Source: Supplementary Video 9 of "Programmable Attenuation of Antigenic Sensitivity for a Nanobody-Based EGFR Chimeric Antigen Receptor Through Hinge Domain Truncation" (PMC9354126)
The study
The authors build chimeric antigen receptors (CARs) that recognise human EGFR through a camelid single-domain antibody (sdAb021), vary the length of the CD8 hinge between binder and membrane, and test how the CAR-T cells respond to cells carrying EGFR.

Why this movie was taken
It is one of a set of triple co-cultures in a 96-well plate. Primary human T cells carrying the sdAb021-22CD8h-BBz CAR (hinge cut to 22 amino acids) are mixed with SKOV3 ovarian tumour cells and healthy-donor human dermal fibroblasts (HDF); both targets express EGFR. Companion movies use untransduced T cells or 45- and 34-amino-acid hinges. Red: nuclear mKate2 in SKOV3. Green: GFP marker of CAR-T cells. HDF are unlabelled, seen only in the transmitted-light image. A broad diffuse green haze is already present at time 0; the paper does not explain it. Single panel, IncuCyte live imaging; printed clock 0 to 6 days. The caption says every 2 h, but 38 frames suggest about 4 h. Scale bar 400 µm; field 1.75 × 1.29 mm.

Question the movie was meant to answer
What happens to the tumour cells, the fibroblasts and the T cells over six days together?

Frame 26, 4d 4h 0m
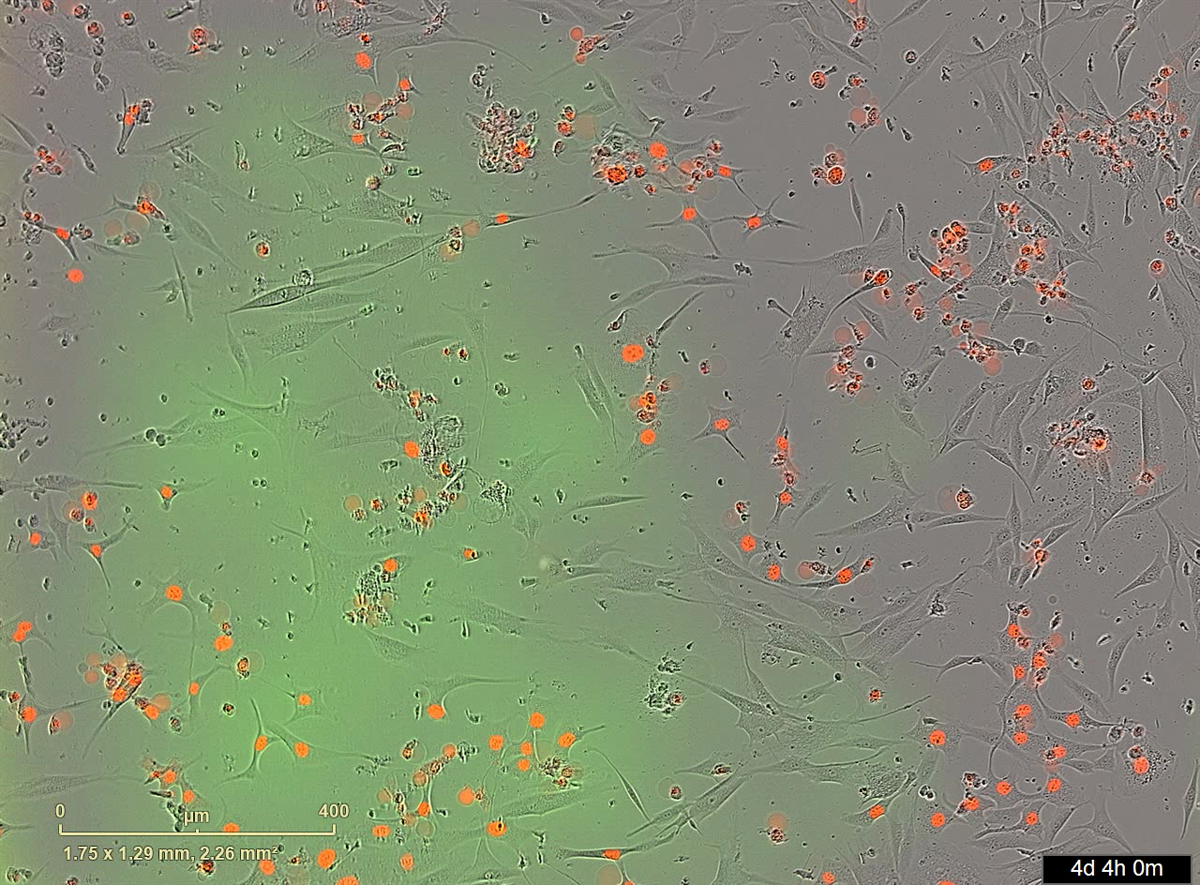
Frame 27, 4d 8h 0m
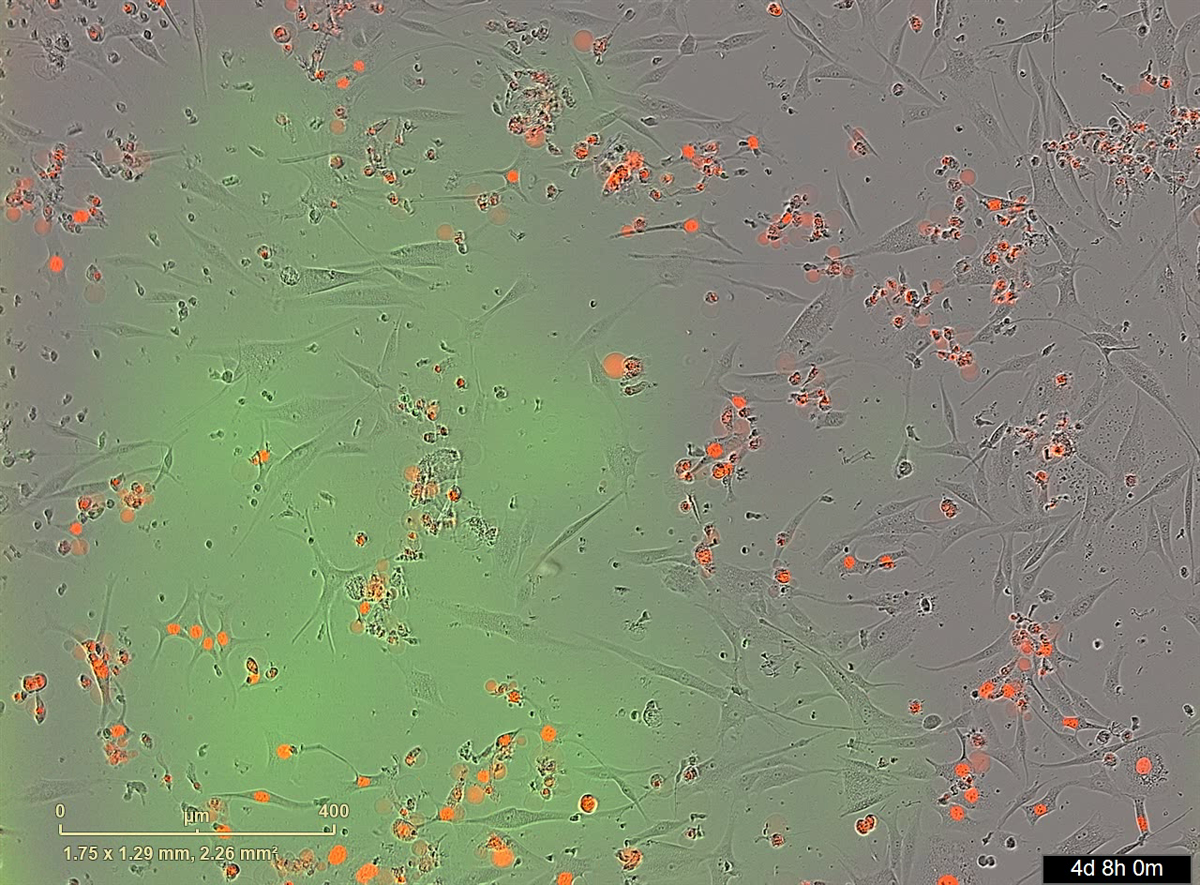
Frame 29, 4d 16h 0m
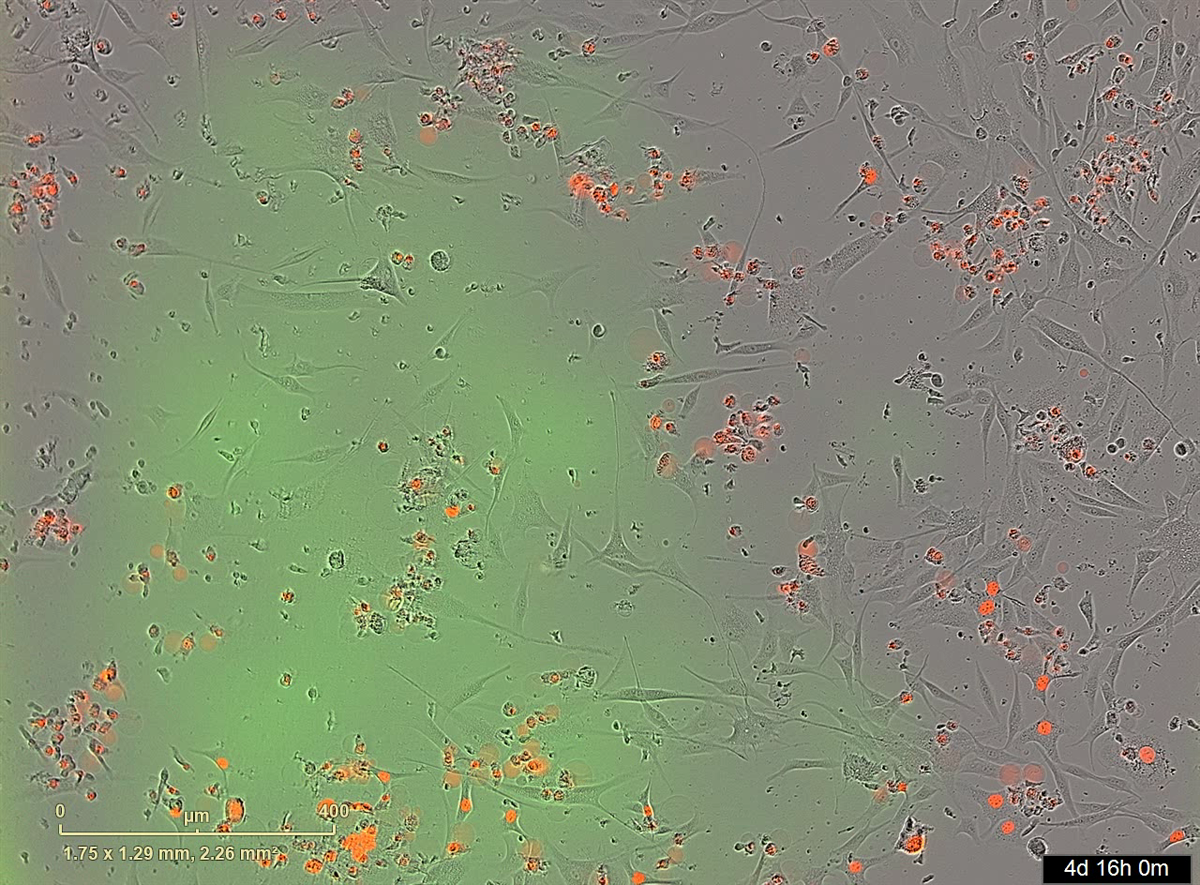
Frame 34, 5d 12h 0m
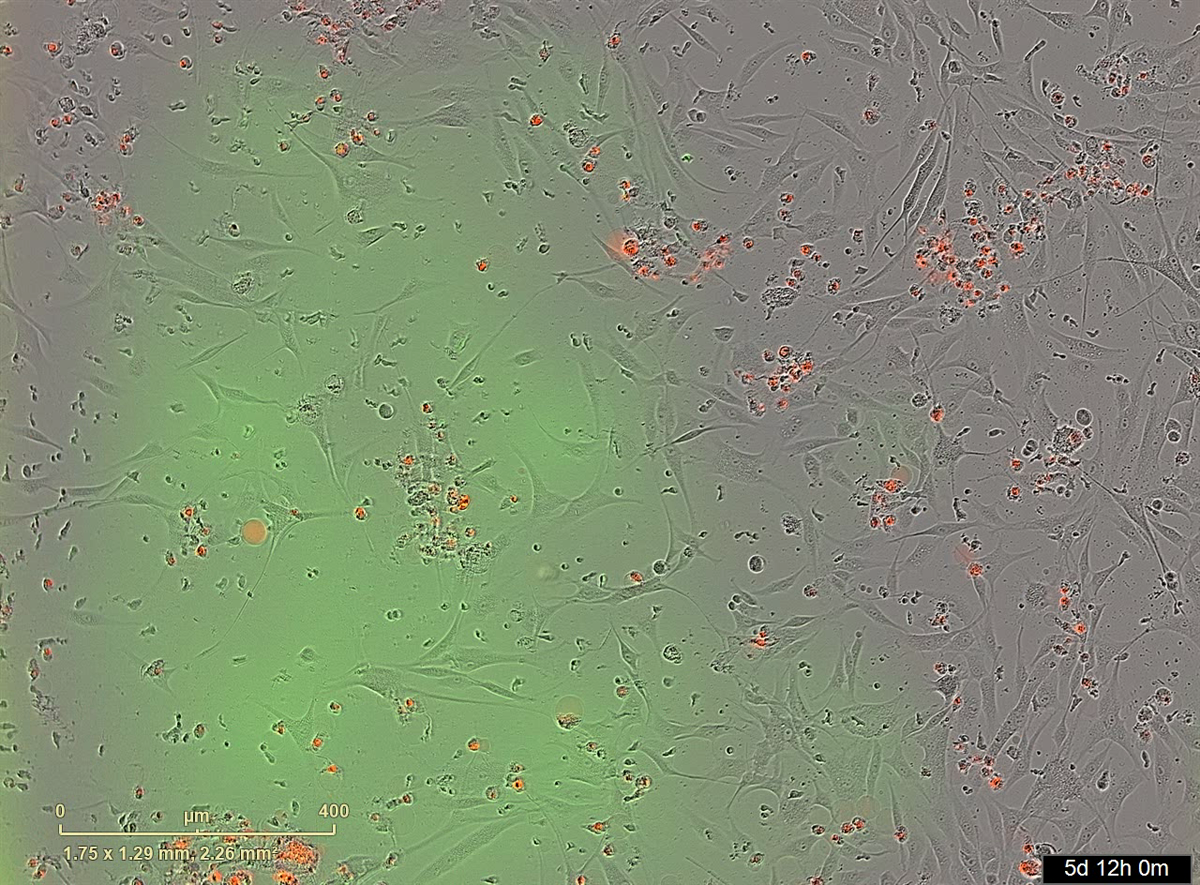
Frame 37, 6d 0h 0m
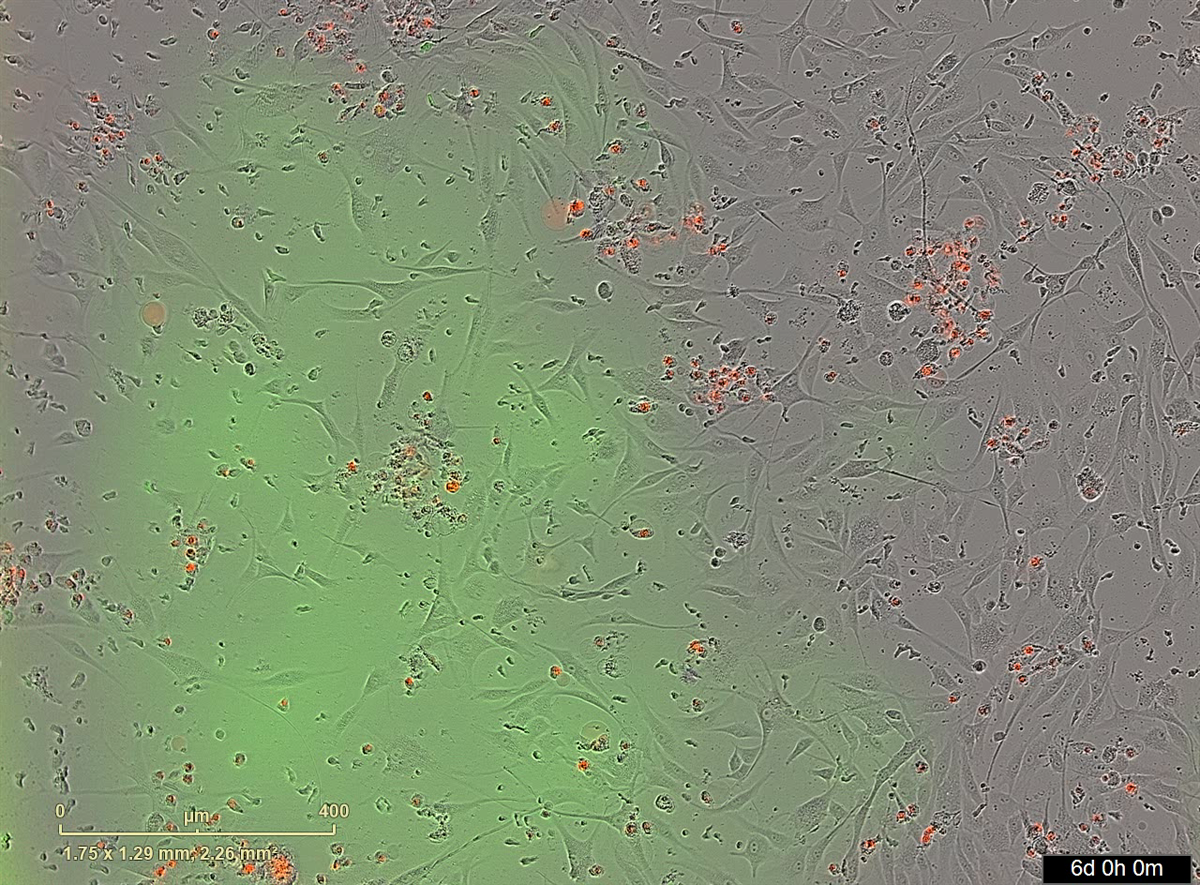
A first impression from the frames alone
Single dark, star-shaped unlabelled cells appear late, resembling the tumour cells' pre-death shape and hinting at slow residual attack on fibroblasts. At several places and times one unlabelled cell contracts to a dark body with thin radiating arms while its neighbours stay broad. The frame-28 example collapses into blebs by frame 29. SKOV3 cells also narrowed to stars before many of their deaths. A possible reading is that the short hinge lowers the rate of fibroblast attack but does not abolish it, with losses hidden by growth of the layer. In the companion 34-amino-acid well the remaining fibroblasts are sparse and stretched, which fits a graded effect. Migrating fibroblasts, reporter-negative tumour cells or another stellate cell type could look alike.

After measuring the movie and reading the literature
Fibroblasts shrink to stars, then often recover
In a well with weakened engineered T cells, a few unlabelled cells (probably fibroblasts) pull in to dark stars late in the movie; of the three clearest, one is replaced by debris and two appear to flatten out again within 4 to 16 hours, so the star shape alone does not mean death, and what causes it is untested.

The question was whether late, dark, star-shaped unlabelled cells reveal slow killing of fibroblasts by the short-hinge CAR-T cells. The tests that would settle it (fibroblast marker, death or membrane-damage dye, perforin or CAR block, contact against chance) cannot be run on this movie, so cause is untested.

The stars are there, 3 of 3. At frame 28 a cell has a small dark body and three long arms; another sits at lower right in frames 30-33; a third appears at upper centre in frame 35. None has a red nucleus. A detector that recovers all three finds no star before frame 26.

Following them changes the meaning. The frame-28 star is replaced at frame 29 by granular debris with T-cell-sized bodies, which fits death. The other two flatten. The frame-35 star is, one frame later, a broad flat cell with two pale nuclei, still flat at frame 37, the last distinct frame (38 is a copy). The lower-right cell contracts at 28, flattens at 29, is dark from 30 to 33, flat at 34, partly contracted at 35-36 and flat at 37. Local contrast follows this, but star values of 27-37 overlap random windows (95th percentile 36.7), so the number supports the images and cannot replace them. A neighbour of the frame-35 star is contracted again at the end, fate unknown. Identities across 4 h were judged by eye.

In the untransduced well no star was found among 4 strict and 38 loose hits; its layer is more crowded, so it is an imperfect control. In the 34-amino-acid well comparable cells occur, one of them dark, flat and then star-shaped with T cells on it. In the 45 well fibroblasts break up from about day 2; stars were not scored there.

The best reading is episodic, mostly sublethal contraction of some fibroblasts by CAR-T cells: 2 of 3 recover, 1 probably dies. Attack is inferred. T cells lie near the stars but near many cells too; cytokines, dying tumour cells or ordinary retraction could do the same. The paper's HDF death with this hinge, close to mock (Fig 6D), speaks against much killing.

The paper already reports graded sparing (Fig 6C,D; Supplementary Fig 8; Fig 5E,G) and residual CAR-T expansion on HDF (Fig 5H). Single-cell contraction and recovery are not in what I read. Repairable damage by cytotoxic T cells is established, including in fibroblast-derived targets (PMC8410835). What remains is a new setting for a known idea, resting on three cells in one well.

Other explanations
(1) Indirect stress from cytokines or dying SKOV3, without CAR contact: about 25%. For: late timing, reversibility, B and its neighbour lie beside tumour debris. Against: equally exposed neighbours stay flat.
(2) Ordinary fibroblast behaviour (migration, tail retraction, respreading): about 20%. For: single cells, reversible, growing layer; B is binucleate and may be a failed or recent division. Against: not found in the untransduced well, which is however crowded and aligned, which could suppress stars.
(3) Stars are a committed pre-death stage, as first written: about 5%. Against: 2 of 3 are flat at the end. For: cell A. A red-nucleated cell beside a multipolar form at f28 was not tracked to death, so the SKOV3 comparison is untested.
(4) Reporter-negative SKOV3 or another stellate cell: about 5%. No marker excludes it; relaxed cells look like the rest of the layer.

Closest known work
Nearest opened: PMC8410835 (passages). CTL deliver sublethal hits that targets repair; serial hits add up to death; targets include transformed mouse embryonic fibroblasts. Same: recoverable injury by T cells. Differs: TCR not CAR; calcium, nuclear-leak and DNA-damage reporters rather than shape; recovery in minutes to hours (median 49 min for nuclear leak), against 4-16 h here. What is left as new: a visible, reversible shape change in unlabelled normal fibroblasts under an attenuated CAR, in 2 cells, cause untested.
PMC9354126 (source, opened): graded HDF loss, no single-cell fate found.
Abstracts only: PMC11601908 and PMC10943873, affinity-tuned CARs spare normal cells; PMC2270773, NK cells kill skin fibroblasts; PMC8984481, review of target resistance.

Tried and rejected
Star rate per well by detector: rejected, because most of the 54 strict hits in the 34-aa movie are T-cell or debris clusters and spindles, and raw counts rise in the CAR wells as T cells and debris accumulate. Contrast as a stand-alone star test: rejected, since star values overlap random windows. Per-fibroblast rates not attempted, layer unlabelled. Registration fails after crowding, so cells were followed by eye. T-cell contact against chance not tested at 4-h sampling. Two further searches for reversible T-cell-induced retraction found nothing close.

